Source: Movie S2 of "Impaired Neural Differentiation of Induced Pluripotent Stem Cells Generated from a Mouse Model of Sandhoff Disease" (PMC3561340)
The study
The authors reprogram neural stem cells from Hexb−/− mice, which lack β-hexosaminidase activity, into iPSCs (SD-iPSCs) using a non-integrating episomal vector carrying c-Myc, Klf4, Oct4 and Sox2. They then test what cell types these lines can form, compared with wild-type iPSCs.

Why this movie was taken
It is part of the basic test of differentiation capacity. SD-iPSCs were aggregated into embryoid bodies in suspension for 7 days, then plated on gelatin-coated dishes in differentiation medium; the live culture was probably filmed about 2 to 5 days after attachment. The clone is not named in the caption, but the related figure uses SFM1022. Single panel, apparently transmitted light with an orange-brown tint; no fluorescent marker is described. The printed text is only the movie label. Frame interval, duration and scale are not given. Movie S1 is the wild-type iPSC counterpart.

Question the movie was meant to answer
Does any part of the differentiating culture show visible activity over time, and if so where and with what pattern?

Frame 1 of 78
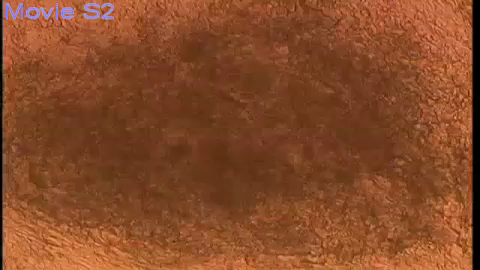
An embryoid body made from Sandhoff iPSCs has settled onto gelatin and spread. Its core is still a mound many cells thick, which absorbs and scatters so much transmitted light that single cells cannot be resolved inside it. Around it the culture thins into an outgrowth: compact, cobblestone-like cells crowd one flank, while at the opposite lower edge the cells lie elongated and roughly parallel, as migrating fibroblast-like or mesenchymal cells often do. With no marker, these identities are guesses from shape.

In embryoid bodies generally, loss of pluripotency signals and contact between neighbours let cells enter all three germ layers. Some mesoderm becomes cardiomyocytes, which assemble sarcomeres, fire spontaneous action potentials, and couple through gap junctions, so that calcium rises together and a whole patch shortens rhythmically. These cells lack β-hexosaminidase, so GM2 ganglioside cannot be broken down normally in lysosomes; the experiment asks whether they can still build working tissue.

A single frame shows architecture, not activity. The culture is attached and structurally varied, but whether any part contracts is still open. A beating patch should pull the same cells inward and release them repeatedly; migration would be slower and one-way, and stage drift would move everything equally.

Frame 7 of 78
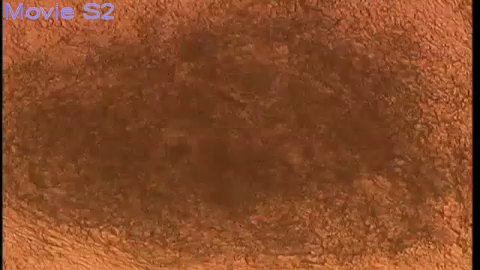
The embryoid body stays mechanically quiet over this interval. The thick core, the paler lobe at its lower flank, the cobblestone cells and the aligned, elongated cells all hold their positions, and no group of cells is clearly pulled inward and released. The fine texture along one side of the mound does change slightly in the last frame, but its landmarks do not move together in any one direction, so video compression could explain it as well as a faint tug.

This stillness does not rule out cardiomyocytes. In other embryoid bodies, young beating patches rest between contractions while pacemaker-like cells slowly depolarize toward threshold, and calcium pumped back into the sarcoplasmic reticulum or out of the cell leaves the myofilaments relaxed. This culture may be in such a pause, or this region may not be contractile. With the frame interval unknown, the length of the quiet period cannot be judged. The steady surroundings do give a good reference for detecting a local twitch later.

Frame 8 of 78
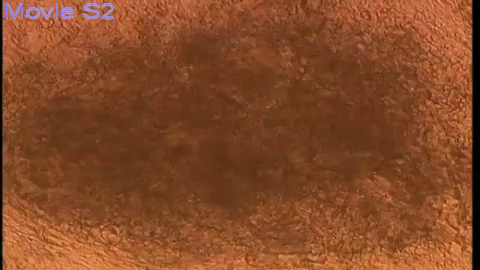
The embryoid body contracts: in a single frame step, tissue on all sides of the thick core is pulled inward. Border cells beside the cobblestone outgrowth move toward the core, the pale lobe is drawn up into it, the far end moves toward the middle, and the core edge opposite the lobe slides toward the flank, farthest of all, by nearly 1% of the field width. Even the aligned cells at the lower margin shift slightly toward the mound. The flank core darkens and blurs where tissue converges, probably because it is gathered and thickened, with some compression smearing added. Opposite sides moving toward each other rules out stage drift.

A shift this abrupt and convergent fits coupled cells shortening together far better than migration. If they are cardiomyocytes, an action potential has probably opened calcium channels, calcium has released myosin to pull on actin, and neighbouring cells are dragged passively. Release to the original positions and repetition would confirm a beat.

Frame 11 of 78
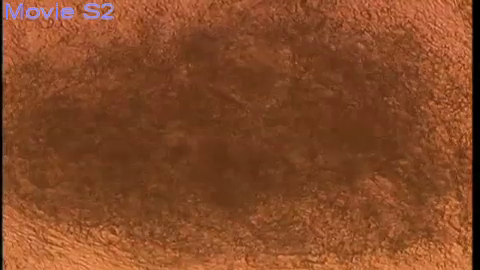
The embryoid body's contraction deepens, peaks, and begins to release. Over the first two frame steps tissue opposite the pale lobe slides farther toward the flank, to a little over 1% of the field width, while the far end, lobe and aligned cells reach their greatest inward pull. In the last step most of the mound gives back about 40% or more of its displacement. The flank beside the cobblestone outgrowth behaves differently: its inward pull fades first, and by the end its cells lie slightly on the cobblestone side of where they started.

A rapid rise, a brief peak and a reversal are what a twitch should do and migration should not. If these are cardiomyocytes, calcium is probably already being removed by SERCA and sodium–calcium exchange, cross-bridges are detaching, and stretched neighbours and matrix recoil. The flank may shift outward because its own cells relax early while tissue around it is still shortened, but that is a guess. Repetition is still needed to show rhythm.

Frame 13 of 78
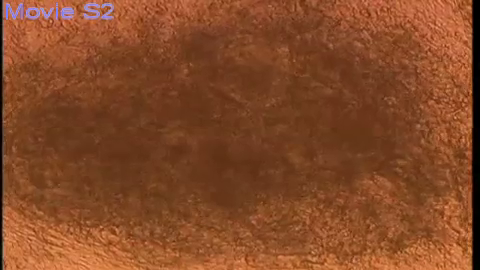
The embryoid body almost completes its release. The far end, the pale lobe, the core edge opposite the lobe and the aligned cells all slide back out toward their resting places, most of it in the first frame step, leaving roughly a tenth to a sixth of the peak displacement. The flank cells that had ended up on the cobblestone side of their starting place move back toward the core, so locally the return looks inward while the mound as a whole is spreading out again.

The same cells were pulled in and let go within about five frames, with the rise taking one or two steps and the release about three. That is a complete contraction–relaxation cycle, which migration or drift would not produce. If these are cardiomyocytes, cytosolic calcium is falling and the myofilaments are disengaging; tissue elasticity and matrix attachments then restore the shape. One cycle does not show rhythm.

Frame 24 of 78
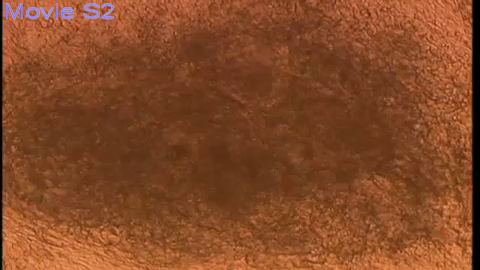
The embryoid body rests for most of this interval, then a second contraction begins in the last frame step. The last trace of recoil disappears over the first few frames, and from about frame 16 to frame 23 the border cells, lobe, far end and aligned cells hold still. Then border cells beside the cobblestone outgrowth move toward the core while the mid-core moves toward them, and the lobe starts to rise; the far end moves only a little, and the aligned cells not yet. Image detail sharpens across the field at frame 16, but nothing moves with it.

A return to rest followed by the same inward pull makes beating much more plausible. If these are cardiomyocytes, the pause is probably diastole, while pacemaker-like cells drift toward threshold. The flank and mid-core move before the margins, so activation may start there, although faint motion at the margin could be lost to compression.

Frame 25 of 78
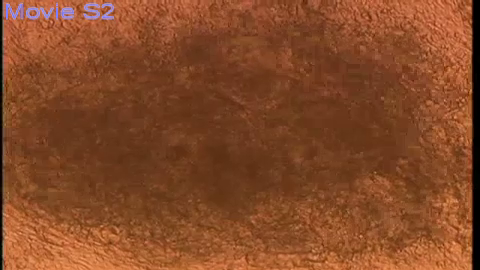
The embryoid body's second contraction spreads through the whole mound in one frame step. The inward movement that began at the flank and mid-core now includes the far end, which is pulled toward the middle, the pale lobe, which rises into the core, and tissue opposite the lobe, which slides strongly toward the flank; the aligned cells at the lower margin are tugged a smaller distance in the same sense. The flank core darkens again, though coarse compression blocks exaggerate how far the opaque tissue reaches. Movement converges from opposite sides, so it is not stage drift.

This repeats the first stroke in pattern and size about 17 frames later, making rhythmic contraction the best reading; one interval cannot show regularity. If these are cardiomyocytes, an action potential has probably spread through gap junctions, which couple beating embryonic heart cells [PMC9866089], and raised calcium in many cells almost together. Non-contractile cells at the margin are probably just being pulled.

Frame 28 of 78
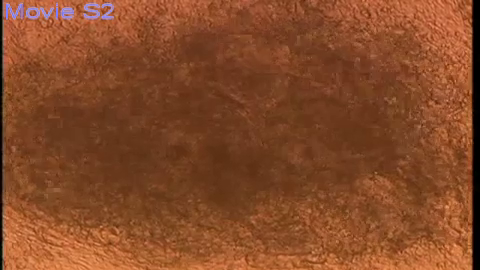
The embryoid body holds its second contraction briefly, then lets most of it go. Tissue opposite the pale lobe reaches its farthest point in the first frame step, starts back in the second, and by the third has returned about four fifths of the way; the far end, mid-core, lobe and aligned cells follow a similar course. The far end and mid-core give back more than that tissue does in the second step, so release is not simultaneous everywhere. The flank again ends slightly on the cobblestone side of its resting place. Small bright border cells reappear as the fast motion slows.

This repeats the first cycle: abrupt pull, short peak, quick recoil. If these are cardiomyocytes, calcium is probably being cleared and cross-bridges are detaching, so stretched tissue and matrix spring back. Regional differences in release could reflect unequal calcium removal or unequal stiffness; motion alone cannot separate them.

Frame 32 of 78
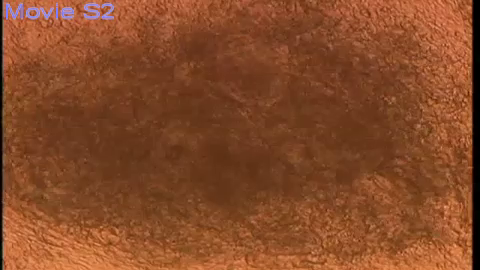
The embryoid body finishes relaxing and comes to rest. A last small recoil runs out over the first few frame steps: border cells beside the cobblestone outgrowth settle back toward the core, and the pale lobe and the far end return to their resting places, so that by frame 31 every region lies almost exactly where it was before the second stroke. The crease near the lobe and other fine detail sharpen at frame 31 across the whole field without any matching movement, so that change is image refresh and not folding.

This slow tail after a quick release resembles the end of the first cycle. In sheets of human iPSC-derived cardiomyocytes relaxation also has a fast and a slow phase, which may reflect calcium pumping and exchange [PMC7511828]; here passive settling of stretched tissue could equally produce it. The full return shows that the contraction is elastic and reversible.

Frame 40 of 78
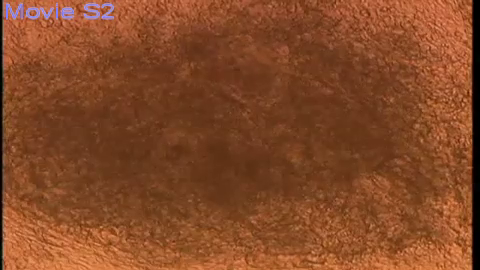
The embryoid body rests until the last frame step, when its third contraction begins. Through frame 39 the border cells, the pale lobe, the far end and the aligned cells hold their places. Then the border cells and flank move toward the core, away from the cobblestone outgrowth, as the mid-core moves the opposite way to meet them and the lobe starts to rise. The far end moves only slightly and the aligned cells not yet, just as in the first step of the second contraction.

The second and third contractions therefore begin in the same order, 16 frames apart. If these are cardiomyocytes, the pause is probably diastole, with pacemaker-like cells drifting toward threshold before coupled neighbours fire. Activation starting in or near the flank and mid-core would explain why they lead, although compression may hide the first faint motion elsewhere.

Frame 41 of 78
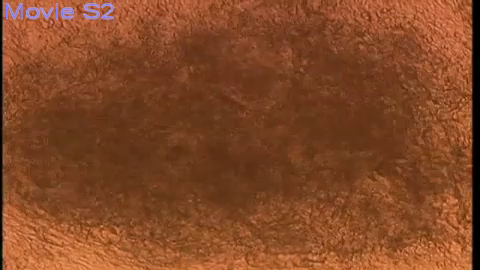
The embryoid body's third contraction becomes full in one frame step. The inward movement that began a step earlier now takes in the whole mound: the far end is drawn toward the middle, the pale lobe rises into the core, tissue opposite the lobe slides toward the flank, and the aligned cells at the lower margin follow by about half as much as the far end. Cobblestone cells farther out hardly move. The core darkens and its ends look more sharply outlined, fitting tissue gathered inward, though blocky compression adds to the effect.

The main strokes, at frames 8, 25 and 41, are 17 and 16 frames apart, so the contraction is repeating on a fairly steady schedule. If these are cardiomyocytes, a pacemaker-like group has probably fired again and gap junctions have recruited its neighbours. The far end may contract itself or be dragged; its strong inward movement fits either.

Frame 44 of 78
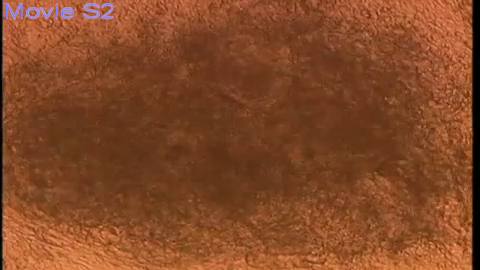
The embryoid body's third contraction peaks and then largely releases. It deepens slightly in the first frame step, begins to ease in the second, and by the third the tissue opposite the pale lobe has returned almost three quarters of the way from its peak, with the far end, the lobe and the aligned cells following. The flank again crosses its resting position and ends on the cobblestone side, so its outward shift belongs to the release and not to the stroke. The bright cell cluster on the border becomes distinct as motion slows.

All three cycles now share the same order: flank pulled in early, whole mound contracted, then flank displaced outward while the rest recoils. If these are cardiomyocytes, calcium is falling and cross-bridges are detaching, perhaps earlier in the flank than in the neighbouring core, which would let still-shortened tissue pull the flank outward. That explanation is a guess.

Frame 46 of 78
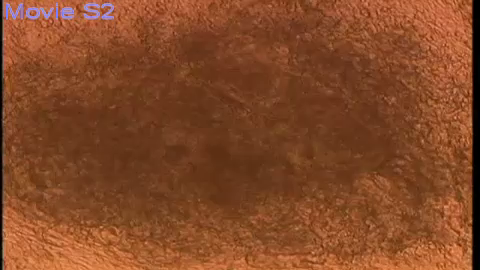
The embryoid body completes its third relaxation. In the first frame step the bright cell cluster and other flank cells move back from the cobblestone side toward the core, while the pale lobe, the far end and the tissue opposite the lobe settle outward; in the second step only a trace of movement remains, and every region is nearly back at its resting position. The whole beat, from first pull to near rest, has taken about six frames.

The last step also adds detail almost everywhere, including quiet regions, without moving landmarks. Such whole-field sharpening also occurred at frames 16 and 31, exactly 15 frames apart, so it is a periodic image refresh with its own schedule, different from the contractions. If these are cardiomyocytes, calcium has probably returned to a low level, most cross-bridges have detached, and the tissue's elasticity has restored its shape.

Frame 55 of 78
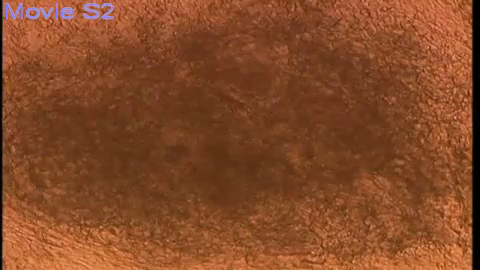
The embryoid body rests through this interval. The last trace of the third relaxation fades within a few frames, and the bright cell cluster bordering the cobblestone outgrowth, the pale lobe, the far end and the aligned cells then all hold their places. Texture softens slightly in the core and changes at the far end by the last frame, but no landmark moves with it, so there is no new stroke.

A still phase with the tissue back in its original position fits beating better than migration, which should keep displacing cells in one direction. If these are cardiomyocytes, they are probably in diastole: cytosolic calcium is low, cross-bridges are mostly detached, and pacemaker-like cells are drifting toward threshold. Earlier main strokes at frames 8, 25 and 41 predict the next near frames 57 to 58, so this quiet period is consistent with the rhythm but does not yet confirm a fourth beat.

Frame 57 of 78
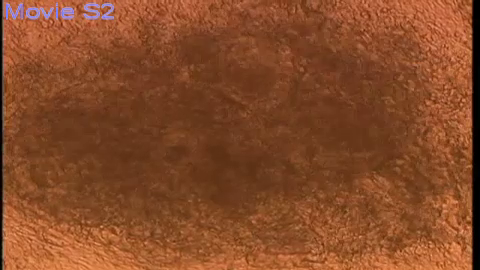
The embryoid body begins its fourth contraction, when the earlier strokes predicted it. It stays at rest for one more frame step; in the next, border cells beside the cobblestone outgrowth and the flank are pulled toward the core, the mid-core moves toward the flank, the pale lobe rises, and the far end is drawn toward the middle. The aligned cells at the lower margin follow slightly. Tissue opposite the lobe has covered only about half of its usual excursion, while the flank is already fully drawn in, so the mound is caught partway through the stroke with the flank ahead.

Main strokes at frames 8, 25, 41 and 57 are 17, 16 and 16 frames apart. Regular, convergent, reversible motion strongly favours spontaneous beating. If these are cardiomyocytes, one dominant pacemaker-like group probably sets the interval and gap junctions recruit the rest, so loss of β-hexosaminidase would not have prevented excitation–contraction coupling here.

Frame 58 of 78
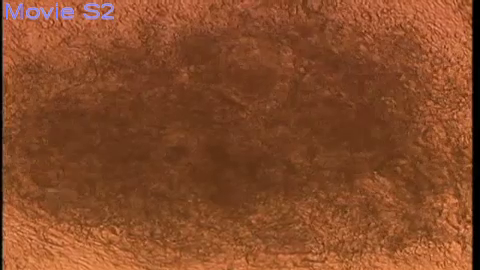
The embryoid body's fourth contraction reaches full depth across the mound. Tissue opposite the pale lobe slides about twice as far toward the flank as in the previous step, the far end is drawn further toward the middle, the lobe rises a little more, and the aligned cells at the lower margin are pulled further in. The flank, which led the stroke, already gives back some of its inward movement. Mottled texture inside the far edge gives way to darker smears, which compression exaggerates, but the displacement there is real and matches the earlier strokes.

The far end has therefore moved inward in every contraction so far. If these are cardiomyocytes, either excitation has spread through gap junctions to a second contractile group there, or shortening elsewhere is dragging it passively. The flank leading the rest by about one frame suggests an order of activation, but with so few frames per beat it is not a measure of conduction.

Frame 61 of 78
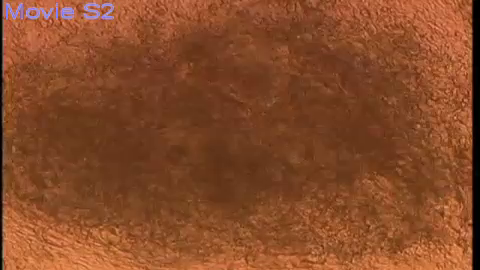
The embryoid body holds its fourth contraction for one frame step and then relaxes almost fully. In the second step the tissue opposite the pale lobe returns about two fifths of the way and the far end rather more, while the flank crosses to the cobblestone side of its resting position; in the third step all of these regions, with the lobe and the aligned cells, come most of the way back to rest. The last step also sharpens texture across the whole mound, a periodic image refresh, but the landmarks really move back as well.

This is the same sequence as in the earlier beats: a brief peak, a release over two or three frames, and a flank that swings outward before settling. If these are cardiomyocytes, calcium is being cleared, cross-bridges are detaching, and stretched neighbours and matrix recoil. Four complete cycles make a single tissue shift or a compression artefact very unlikely.

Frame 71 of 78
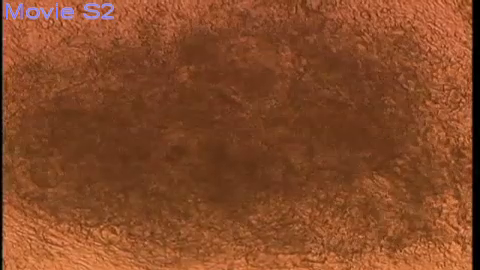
The embryoid body rests, then makes its fifth contraction in the last frame step. The remaining recoil of the fourth beat fades within a few frames, and from about frame 64 to 70 the border cells, the pale lobe, the far end and the aligned cells hold still. Then the whole mound is pulled inward at once: border cells move toward the core, the lobe rises, the far end is drawn toward the middle, tissue opposite the lobe slides toward the flank, and the aligned cells follow slightly. The flank core darkens as before.

Pattern and size match the earlier strokes, so this is a true beat. It comes about 14 frames after the fourth, against 16 to 17 between earlier ones. If these are cardiomyocytes, pacemaker-like cells have probably reached threshold sooner; beat-to-beat variation is normal in cardiomyocytes derived from pluripotent cells [PMC6773847]. The rhythm is therefore steady but not fixed.

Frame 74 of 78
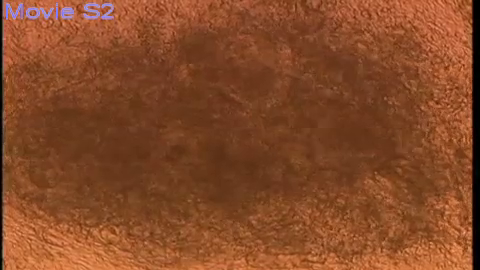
The embryoid body's fifth contraction peaks and starts to release. Over the first two frame steps the tissue opposite the pale lobe slides farther toward the flank and the lobe and the far end stay drawn in, while the flank itself loses its early inward pull. In the last step the mound gives back about 40% or more of its displacement, the aligned cells at the lower margin ease outward, and the bright cell cluster and other flank cells end slightly on the cobblestone side of their resting place. The smearing of the thick core in that step therefore accompanies relaxation and not a new stroke.

The early fifth beat thus follows the same sequence as the others and reaches much the same size. If these are cardiomyocytes, enough calcium was probably reloaded in the shorter pause to support a near-normal contraction, but the movie shows only motion; it does not measure calcium or identify the cells.

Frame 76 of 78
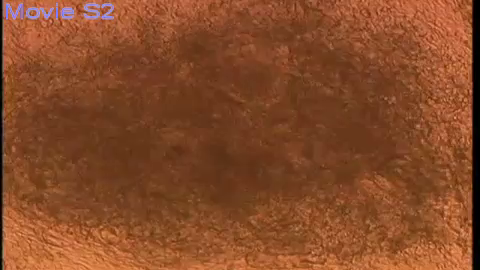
The embryoid body completes its fifth relaxation. In the first frame step the far end, the pale lobe and the tissue opposite the lobe slide back out, leaving about a fifth of the peak displacement or less, and flank cells settle back from the cobblestone side toward the core. In the second step the remaining offset almost disappears, and the aligned cells are at rest again. Detail sharpens across most of the mound in the last step, which is the periodic image refresh and adds no movement of its own.

The return comes about four to five frames after onset, as in the earlier beats, so the shorter pause before this beat has not visibly slowed relaxation. If these are cardiomyocytes, calcium removal and cross-bridge detachment have probably run their normal course, and elastic tissue and matrix have restored the mound's shape.

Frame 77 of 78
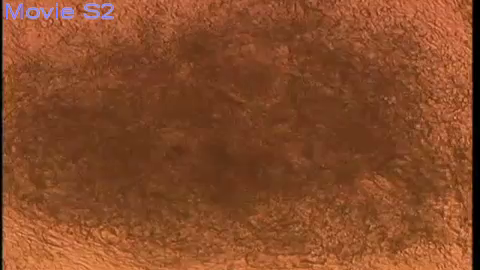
The embryoid body is at rest in this step. The bright cell cluster, the border cells beside the cobblestone outgrowth, the pale lobe, the far end and the aligned cells all keep their places, close to where they lay before the fifth beat. If these are cardiomyocytes, they are probably back in diastole, with cytosolic calcium low.

Across the movie the mound contracts and fully relaxes five times, with the main strokes 16 to 17 frames apart and then about 14. Each time the flank is drawn in early, the whole core and its margins are pulled inward, and everything returns within about five to six frames. Spontaneous beating by coupled cardiomyocytes is the best explanation, which would mean cells lacking β-hexosaminidase can still build contractile tissue. Confirming their identity would need cardiac markers or calcium imaging, and the beat rate remains unknown without a frame interval.

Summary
The Sandhoff iPSC embryoid body has spread from a thick core into cobblestone-like cells on one flank and elongated, aligned cells at the lower margin. The whole mound contracts and relaxes five times, with main strokes at frames 8, 25, 41, 57 and 71. In each, tissue on opposite sides converges: flank border cells and the far end move toward the core, the pale lobe rises into it, and tissue opposite the lobe slides toward the flank, by a little over 1% of the field width. The aligned cells are tugged a smaller distance. All regions return nearly to their starting places within about five to six frames, then rest. The best explanation is spontaneous beating: in other cultures, pacemaker-like cardiomyocytes depolarize, gap junctions spread excitation [PMC9866089], and calcium makes coupled cells shorten; calcium clearance then lets stretched tissue recoil. None of these steps is measured here.

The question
Yes: the culture shows repeated, reversible contraction of the whole mound, strongest in the core beside the cobblestone outgrowth and also clear at the far end. The intervals are about 17, 16, 16 and 14 frames, with near-complete stillness between beats (for example frames 16 to 23 and 50 to 56). Convergent motion rules out stage drift, and the return rules out migration. Whole-field sharpening at frames 16, 31, 46, 61 and 76 is an image refresh exactly 15 frames apart and does not set the beats. Without a frame interval there is no beat rate. The motion does not identify cardiomyocytes. The wild-type movie, which the authors caption as beating cardiomyocytes, shows a rounder mound deforming about every 49 frames while cells around it stay still; shape and perhaps timing differ, so rates and strength cannot be compared.

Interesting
First, the fifth beat comes early, after about 14 frames instead of 16 to 17, yet is nearly full-sized. Beat-to-beat variation is normal in cardiomyocytes derived from pluripotent cells [PMC6773847], so one pacemaker-like group with a variable interval could explain it, or a second site may have fired first. Moderate confidence that it was early; low confidence in the cause. Longer, timed video with voltage imaging would separate these.

Second, the flank and mid-core move before the far end and margins, most clearly at frames 24 and 40, and at frame 57 the flank is fully drawn in while tissue opposite the lobe is only halfway. Activation may begin near the flank and spread, or the flank may simply be softer; compression may also delay faint motion at the margin. Low to moderate confidence. Fast calcium imaging with a gap-junction blocker would test it.

Third, flank cells move in two phases: toward the core as the stroke starts, then slightly toward the cobblestone cells as the mound relaxes (frames 11, 28, 44, 60 and 74). Early relaxation of the flank while neighbouring tissue is still shortened could pull it outward; uneven elastic recoil is an alternative. Moderate confidence in the motion, low in the cause. Calcium imaging with strain mapping, and staining for cardiac troponin T and smooth-muscle myosin, would locate the force generators and test whether they are cardiac or smooth muscle.

